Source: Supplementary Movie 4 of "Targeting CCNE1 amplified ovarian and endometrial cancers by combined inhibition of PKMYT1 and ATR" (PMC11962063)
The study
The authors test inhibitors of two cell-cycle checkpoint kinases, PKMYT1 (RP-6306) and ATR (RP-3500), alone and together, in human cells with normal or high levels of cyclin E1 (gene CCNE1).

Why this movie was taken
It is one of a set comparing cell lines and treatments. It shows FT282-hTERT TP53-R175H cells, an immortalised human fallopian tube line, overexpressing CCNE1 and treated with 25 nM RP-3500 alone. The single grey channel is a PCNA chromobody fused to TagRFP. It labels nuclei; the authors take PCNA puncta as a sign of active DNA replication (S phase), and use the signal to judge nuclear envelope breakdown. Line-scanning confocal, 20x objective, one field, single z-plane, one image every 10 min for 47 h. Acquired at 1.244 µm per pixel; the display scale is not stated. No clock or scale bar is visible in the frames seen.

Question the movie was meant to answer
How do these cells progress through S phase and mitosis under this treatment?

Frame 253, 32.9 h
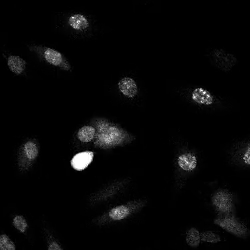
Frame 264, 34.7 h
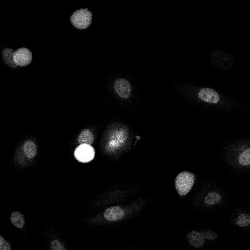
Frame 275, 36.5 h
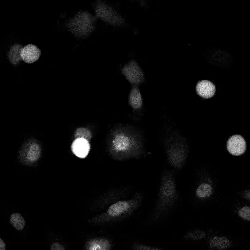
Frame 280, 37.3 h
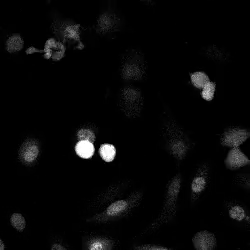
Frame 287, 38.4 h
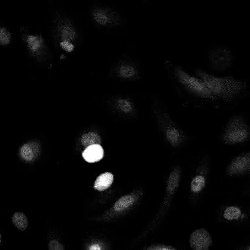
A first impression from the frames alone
A cell finishes visible replication and then does not divide for about 12 h, although ATR is inhibited. Seen: this nucleus carries bright PCNA puncta at about 26-31 h and looks more even from about 33 h. It is still one interphase nucleus with a cytoplasmic chromobody halo in every later sheet frame to 47.0 h, about 12 h of real imaging. A division plus roughly 2 h of nuclear rebuilding could hardly be missed between these frames. Most tracked cells went from puncta loss to nuclear breakdown in about 0.4-2 h. Established: ATR inhibition weakens restraint of CDK1, while PKMYT1 and WEE1 can still phosphorylate it. Inference: this may be a G2-like arrest or mitotic bypass that does not need ATR, in a p53-mutant cell. The cell already had a lobed nucleus and possible micronucleus after its birth, so inherited damage could be the trigger. The notes stress shortened G2 and do not report this opposite outcome.

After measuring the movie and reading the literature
Two treated cells fail to divide again
In one film of cyclin-E-high cells given an ATR inhibitor, 2 of 10 second-generation cells with a known outcome lost their DNA-copying spots and then stayed undivided for about 11-13 hours, to the end of the film; why is untested.

What the claim would need and does not have comes first. G2 needs DNA content or cyclin B; a role for the drug needs an untreated CCNE1-high film; ATR independence needs proof that ATR was off in these cells. None is in this movie set.

What is seen is that a cell lost its replication foci and did not divide. With every sixth frame a repeat and frames 1-48 real, f253-f340 is 12.1 h. Two trackers and the frames show one intact nucleus to the end. Texture rises to 14.5 at f220-239 and falls to 6.0 at f260-279, then 3.5, so the firm wait is about 11 h.

A second cell, at left, has foci at f217-231 and none by about f260, then stays undivided for about 11-13 h. Of 14 second-generation tracks, 8 entered mitosis, 2 did not, and 4 have unknown outcome: 2 of 10 known. Dividers waited 0.4-4.6 h by the same rule, except the probable sister at 9.0 h, which was cut by the field edge. Thus a very long delay and an arrest cannot be told apart.

Several measurements count against a clean reading. The target's normalised S texture (8.5-8.8%) is lower than in most neighbours and lower than its own G1 value, and the S-end rule failed on it. The rule also gave long waits in some first-generation cells, judged to be G1 peaks from plots only. The target enlarges, dims and loses about 40% of its signal; the left cell does not, and its texture rises slightly at the last frame. The target was born lobed with a small body, but the left cell was not, and the target's misshapen probable sister did enter mitosis. Inherited damage is therefore a guess.

The other five films gave no confirmed case, but I viewed only 8 of 26 flagged runs, the screen caught 1 of 2 known positives, and one wild-type nucleus given both drugs stayed smooth for 20.9 h. Specificity is unknown.

The paper counts only nuclear breakdown with foci; Fig. 5C has no category for these cells. Long G2 with cyclin E, and prolonged G2 arrest in p53-knockout cells, is published (PMC7619399). What remains new is two cells in one treated film: real, unreported, of a known kind. A cyclin B1 or FUCCI reporter with an untreated CCNE1-high control would decide it.

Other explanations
1. Long G2 that would have ended in mitosis after the film: included in the 50% above; cannot be separated from arrest.
2. Exit from G2 without mitosis (about 15%). For: target loses about 40% of integrated signal and its nucleus enlarges. Against: left cell does neither; published bypass after cyclin E needed p53.
3. Very slow or stalled S phase with faint puncta (about 15%). For: weak signal, 20x single plane, left-cell texture rise at f340. Against: target absolute texture falls fourfold.
4. Target never completed a normal S phase and is in G1 or quiescence (about 15% for the target, 5% for the left cell). For: G1 texture exceeds its S texture; a neighbouring mitotic cell squeezed it at f220-232. Against: texture had already risen at f200-219.
5. Missed division or track swap (under 2%): two trackers and frames agree.
6. Flattening, focus or bleaching may explain the target's dimming but not the absence of division.
7. Fusion with the faint neighbour: not supported; a dark gap separates them from f246.

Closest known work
Nearest opened: PMC7619399 (passages). Cyclin E lengthens G2 (median 8 to 10 h in U2OS that later divide; 21 h before bypass), via Chk1; p53-knockout U2OS show prolonged G2 arrest with high cyclin B, and p53-knockout RPE1 stay in G2 longer. Same: cyclin E, defective p53, long post-S wait. Left as new: only that such a wait is seen in 2 FT282 CCNE1-OE TP53-R175H cells during RP-3500 treatment.
PMC9046089 (passages): same line and chromobody, first G2 plotted with DMSO or RP-6306; no ATR inhibitor in the passages read.
PMC12316910 (abstract only): G2 damage gives p21-mediated mitotic bypass.
PMC7542455 (abstract only): cyclin E1, TP53-mutant RPE1, replication stress, ATR/WEE1 inhibitors.

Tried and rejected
Raw CV texture: noise-limited as the nucleus dimmed (about 0.08 throughout), replaced by inter-frame covariance. Automatic S-end rule: fails where G1 nucleolar texture exceeds S texture, including on the target. Automatic screen of other movies: missed the target's late wait, 18 of 26 flags not inspected, so not used as proof of absence. Sister comparison (track 120-328): rounds about f299, divides about f325, but was cut by the edge, so identity and S-end are uncertain. Third candidate (72,99)->(10,56), 10.7 h low texture: not counted, outcome unknown. Fusion rejected.

